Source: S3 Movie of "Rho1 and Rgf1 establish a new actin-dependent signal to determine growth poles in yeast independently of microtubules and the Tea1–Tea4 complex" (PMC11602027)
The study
The authors use genetics, drug treatments and live imaging in the rod-shaped fission yeast Schizosaccharomyces pombe to study how cells choose where on their surface to grow. They work on Rgf1, an activator (GEF) of the GTPase Rho1, and on Tea1, a landmark protein that microtubules deliver to the cell tips.

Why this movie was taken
It follows living cells that lack both genes (rgf1Δ tea1Δ), growing in rich YES medium at 30°C with no drug or stress applied. LifeAct-GFP (green) labels filamentous actin; it is superposed on the transmitted-light DIC image (gray), which shows the cell outline. Single panel, one picture every 2.5 min for 120 min (48 frames); no clock is printed. Scale bar 2 µm. The caption does not state whether the green image is a single plane or a projection. No wild-type or single-mutant cells are shown alongside in this file.

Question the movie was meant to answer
In cells lacking both Rgf1 and Tea1, where is actin found over time, and what happens to cell shape?

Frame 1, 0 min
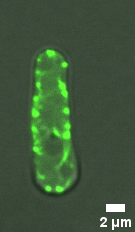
Fission yeast keeps its rod shape by confining wall synthesis to its tips. There, Cdc42 and formins build actin cables, tracks along which myosin V carries secretory vesicles, while Arp2/3 assembles short-lived actin patches at endocytic sites. Patches normally cluster where the cell is growing, so LifeAct reports both the tracks and, indirectly, the growth zone. Microtubules deliver Tea1 to the tips, marking them as the places to grow; Rgf1 activates Rho1, which stimulates β-glucan synthesis and signals to the wall integrity pathway. With both gone, the question is whether the cell can still hold actin at its ends and, if not, where it adds new surface.

This double mutant holds its actin loosely at this moment. Patches line both flanks for most of the cell's length, with only one or a few at each tip, whereas an interphase wild-type cell would concentrate them at one or both ends. That could mean poor polarity, but the cell is about 15 µm long, roughly the length at which fission yeast stops growing and enters mitosis (about 14 µm; PMC9697909), when patches also leave the tips; one frame cannot separate the two. Cables still form: a curved bundle runs through the wider half, so filament assembly persists. The cell is still a rod, but one end is broader, perhaps from earlier misdirected growth. No actin ring spans the middle yet.

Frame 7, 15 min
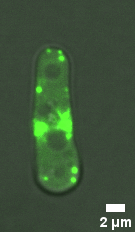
The cell is most likely dividing: it has gathered its actin into an equatorial division site. From about 3 min, actin accumulates on opposite sides of the cortex near mid-length, a faint strand links them at 5–8 min, and by 15 min both are large masses with short filaments splaying from one. That pattern fits a contractile ring seen in cross-section, joined by endocytic patches and cables. In wild-type cells, the formin Cdc12 and myosin II build the ring, and patches then gather there to support septum synthesis.

The narrower tip keeps a patch cluster until about 13 min, and by 15 min both ends hold only a few patches, so actin is being redeployed from the ends. The scattered patches of the first frame were therefore probably mitotic rather than a sign of lost polarity. Tea1 and Rgf1 are apparently dispensable for concentrating actin at mid-cell. The outline shows no furrow, and at most a faint trace of septum at one flank; without a clear one, lateral growth sites remain a less likely alternative.

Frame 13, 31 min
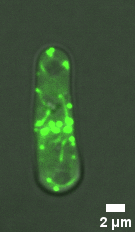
The cell is now completing cytokinesis and has built a septum. By 18 min the two cortical masses had joined into a continuous band of actin, and in the same frame the transmitted-light image shows a thin wall line growing in from both flanks; by 23 min this line crosses the whole cell, and it sharpens through 31 min. That rules out separate lateral growth sites, the alternative I left open at 15 min, and fits a closing ring trailed by septum synthesis. When the last gap closed is uncertain, because an incomplete annular septum can also look like a full line from the side.

The actin band stays dense until about 28 min, then by 31 min breaks into discrete patches in two loose rows roughly 0.7 µm apart, one on each side of the septum. This is probably endocytosis on both new faces after the ring has disassembled. The outline is still smooth, as expected before the daughters separate.

Cables extend from mid-cell into both halves, and another curves beneath the broad tip, so cable assembly persists without Tea1 and Rgf1. Each end keeps only a few changing patches and the outline has not lengthened: the actin is loosening from mid-cell, but neither daughter has clearly chosen a growth site.

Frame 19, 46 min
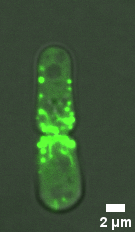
The two daughters are now splitting apart. The septum is still one straight line in a smooth outline at 38 min; by 41 min both flanks of the division site are cleft, one more sharply than the other, and the single line has opened into two outward-bowing edges, the new cell ends. Probably glucanases, known from other work to be Eng1 and Agn1 (PMC10890238), have digested the primary septum and surrounding wall, letting turgor push the flat septum faces out into rounded new ends. The pair grew only from about 15.4 to 15.6 µm between 31 and 38 min, then gained roughly 1.1 µm in one 2.5 min step and about 1.8 µm by 46 min. That burst suits bulging at the new ends better than tip growth.

Actin has not kept loosening, as I suggested at 31 min: after shifting among patches and cables, it gathers densely behind both new ends, while the old ends keep few or no patches. This could be wall remodelling after separation or the start of new-end growth; wild-type daughters normally resume at the old end first. Both daughters look intact.

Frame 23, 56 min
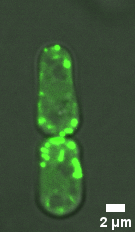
The two daughters now organise actin differently. The daughter with the narrower old tip loses about half of the actin at its new end by 51 min, keeping changing patches there, and regains patches at its old tip from 49 min, which may be a first step toward resuming growth there. Its broader sister stays loaded at the new end and sends cables away from it at 49 min, while its old end holds only a few changing patches. In cells lacking Tea1 alone, one daughter commonly fails to grow at its new end and the other at its old end (PMC3475658), and this asymmetry would fit.

The broader sister's actin also strays: patches on one flank, appearing at 51 min, merge into a dense stretch about 2–4 µm behind the new end. This could mark misplaced growth or transient endocytosis, as that flank shows no clear bulge.

Meanwhile the new ends round up into domes, still touching at a narrow contact. The pair gains about 0.7 µm over the 10 min, in ever smaller steps, so the separation burst has slowed and sustained growth is not yet established.

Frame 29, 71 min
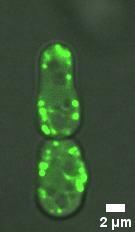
The broader sister now appears to be growing from its side. Its flank actin persists through shifting clusters from 56 to 71 min, and the wall there bows out gradually from about 61 min, reaching roughly 0.5 µm by 71 min at about mid-cell. This supports misplaced growth over the transient endocytosis I left open at 56 min. Cables reach inward from the site at 66–71 min, so formins are probably active there and could guide secretory vesicles to it. Meanwhile the new end loses most of its dense actin after 59 min, which weakens my suggestion of new-end growth. The opposite-ends pattern may still explain it: when cells lacking Tea1 and the division protein Fic1 became T-shaped, it was the daughters expected to grow at the new end that grew at neither end (PMC3475658). Cells lacking Rgf1 often grow at only one end (PMC9697909), so its loss might likewise disable the new end here, but this recording has no single mutants to test that.

The narrower sister keeps patches at its old tip from 61 min, densest at 71 min, yet others still line its flanks and new end. The pair lengthens by only about 0.25 µm, so neither daughter shows vigorous tip growth.

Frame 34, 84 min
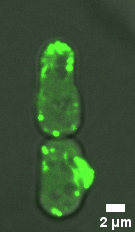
Both daughters have now concentrated their growth machinery, but in different places. The broader sister is building a side branch: its mid-flank bulge advances another 0.5 µm or so and becomes more pointed, while actin there, though looser at 79–82 min, is a dense mass roughly 3 µm long by 84 min. Strands reaching inward at 74 and 79 min are probably cables that could bring in vesicles. Steady outgrowth under persistent actin fits polarized wall synthesis better than passive yielding of a weak wall, although loss of Rgf1 could also soften it. From 77 min its opposite flank loses most of its patches, and those at both its ends come and go without forming a lasting cap.

The narrower sister instead gathers a compact cap at its old tip from 77 min, just as its new end, still patch-rich at 74 min, empties; it has few flank patches left by 84 min and lengthens by about 0.3 µm. Neither Tea1 nor Rgf1 is therefore strictly required to polarize actin at an end; what appears unreliable is where the site forms. Competition for active Cdc42 probably lets one site dominate in each cell.

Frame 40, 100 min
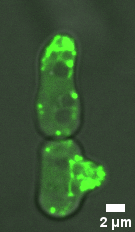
The broader sister has turned its bulge into a true side branch. The protrusion lengthens by about 0.9 µm, fastest after 97 min, and its flanks become concave so that a neck forms. Actin stays at the advancing apex in every frame, while the cell's own ends keep only fleeting patches and do not extend. Growth confined to an apex argues further against passive yielding of a weak wall: this is tip growth at the wrong place. Strands reach back from the branch at 87, 89 and 97 min, and by 100 min a bundle about 3.5 µm long crosses its base, probably formin-built cables connecting the site to the cell body.

The narrower sister now clearly elongates at its old tip, by about 0.7 µm, mostly after 89 min. Its cap leans to one side at 92 min and the other at 94–97 min, and the tip becomes lopsided. The polarity zone may be wandering because it is poorly anchored, although caps also fluctuate in normal cells.

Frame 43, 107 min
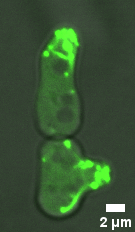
Each daughter is now extending at a single site. The broader sister's branch advances another 0.7 µm, about half as fast again as its average over the previous quarter hour, with actin at its apex throughout, so the misplaced site is stable once established. Patches pull together at the apex at 102 min, then also form clusters on both sides of the neck at 105 min, probably reflecting shifting endocytosis around the secretion zone. Cables turn over within a frame or two: the bundle at the base is gone by 102 min, one reaches inward from the new end at 105 min, and by 107 min a thick one runs about 3.5 µm along the flank from the neck to near the old end. It could deliver vesicles to the branch if formins there built it, but its direction is not visible. Neither original end visibly extends.

The narrower sister's old tip speeds up, gaining about 0.7 µm, while patches thin out elsewhere. Its actin favours the branch-facing flank at 105 min, and by 107 min the narrowed tip leans that way, supporting a wandering growth zone.

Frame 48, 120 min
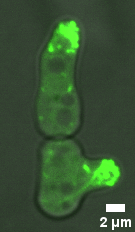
Both sister cells keep growing at the sites they had already chosen, so the movie ends with one T-shaped cell and one bent rod. The broader sister's branch advances about another 0.9 µm, somewhat slower than just before, to roughly 3.7 µm long, with actin at its apex throughout. At 110 min a bright actin loop closes across the branch base. It is probably cables curving around an organelle rather than a contractile ring, because it is gone by 112 min and leaves no constriction, and the narrower sister's tip shows a similar loop around a dark round body at 115 min. By 117 min a thick cable joins the apex to the cell body, and at 120 min fainter strands fan into it, so the branch probably remains the main target for secretion. Patches at that cell's own ends stay fleeting.

The narrower sister's old tip gains about 0.8 µm, spread over the whole interval; it has slowed by about a third but not stopped. Its cap favours the branch-facing flank throughout, making the lean look more like a persistent bias than free wandering.

In this pair, losing Tea1 and Rgf1 leaves polarized growth possible but its position unreliable; each gene's share cannot be separated here.

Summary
Fission yeast grows where polarity proteins focus actin: cables guide secretory vesicles there, and endocytic patches cluster around them. The same machinery moves to mid-cell for division. Without Tea1 and Rgf1, this cell began with patches along its flanks, probably because it was entering mitosis. It gathered actin at mid-length by 15 min, formed a band across the cell by 18 min as a septum grew in from the flanks, and had a septum line across its full width by 23 min, with patches on both sides by 31 min. The daughters split abruptly between 38 and 41 min, their new ends bulging as actin collected behind them.

They then diverged. The narrower sister regained patches at its old tip from 49 min, built a cap from 77 min as its new end emptied, and clearly elongated after 89 min, leaning to one side. The broader sister concentrated actin on its flank from 51–56 min, bulged there from about 61 min, and had a necked branch by 100 min, roughly 3.7 µm long at 120 min. Cables repeatedly linked branch and body. Neither new end visibly grew after the separation burst.

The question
Actin is at mid-cell during division, then briefly behind the new ends, and finally at one dominant site per daughter: an old tip in one, a lateral site in the other. Shape follows actin, giving one bent, tapered rod and one T-shaped cell. Frames at 15–46 min show division, 56–71 min the misplaced site, and 84–120 min outgrowth beneath persistent actin. The movie answers clearly for this pair. It answers only partly for the genotype, because it shows one lineage without wild-type or single-mutant controls. A companion movie shows a tea1Δ cell that still has Rgf1 growing a similar side branch, with Rgf1 at its apex, but during recovery from osmotic stress, so loss of Tea1 can be enough under stress; the two genes' shares in unstressed cells remain open. Nor does the movie prove that actin caused the bulge, although actin gathered there first.

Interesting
The flank site gathered actin within about 10–15 min of separation and stayed in place, whereas the broader sister's ends kept no lasting cap. Choosing a site may fail while maintaining it survives, perhaps through Cdc42 feedback. Moderately confident; image active Cdc42 (CRIB reporter) and wall synthases from septation onward, and deplete actin cables after bulging begins.

Both growing regions are about 3 µm across, narrower than the 3.5–5 µm bodies behind them. The polarity zone may be smaller without these proteins. The narrowing is visible, the cause speculative; measure CRIB zone width against tip width in single and double mutants.

Genetically identical sisters chose different kinds of site. Without Tea1, one daughter commonly fails at its new end and the other at its old end; in cells also lacking Fic1, T-shapes arose in daughters expected to grow at the new end that grew at neither (PMC3475658). The broader sister fits this if loss of Rgf1, which often leaves cells growing at one end (PMC9697909), disabled its new end. Its inherited broad end, or chance, could matter instead. Low confidence; score many sister pairs by end width, with birth scars marked, in single and double mutants.

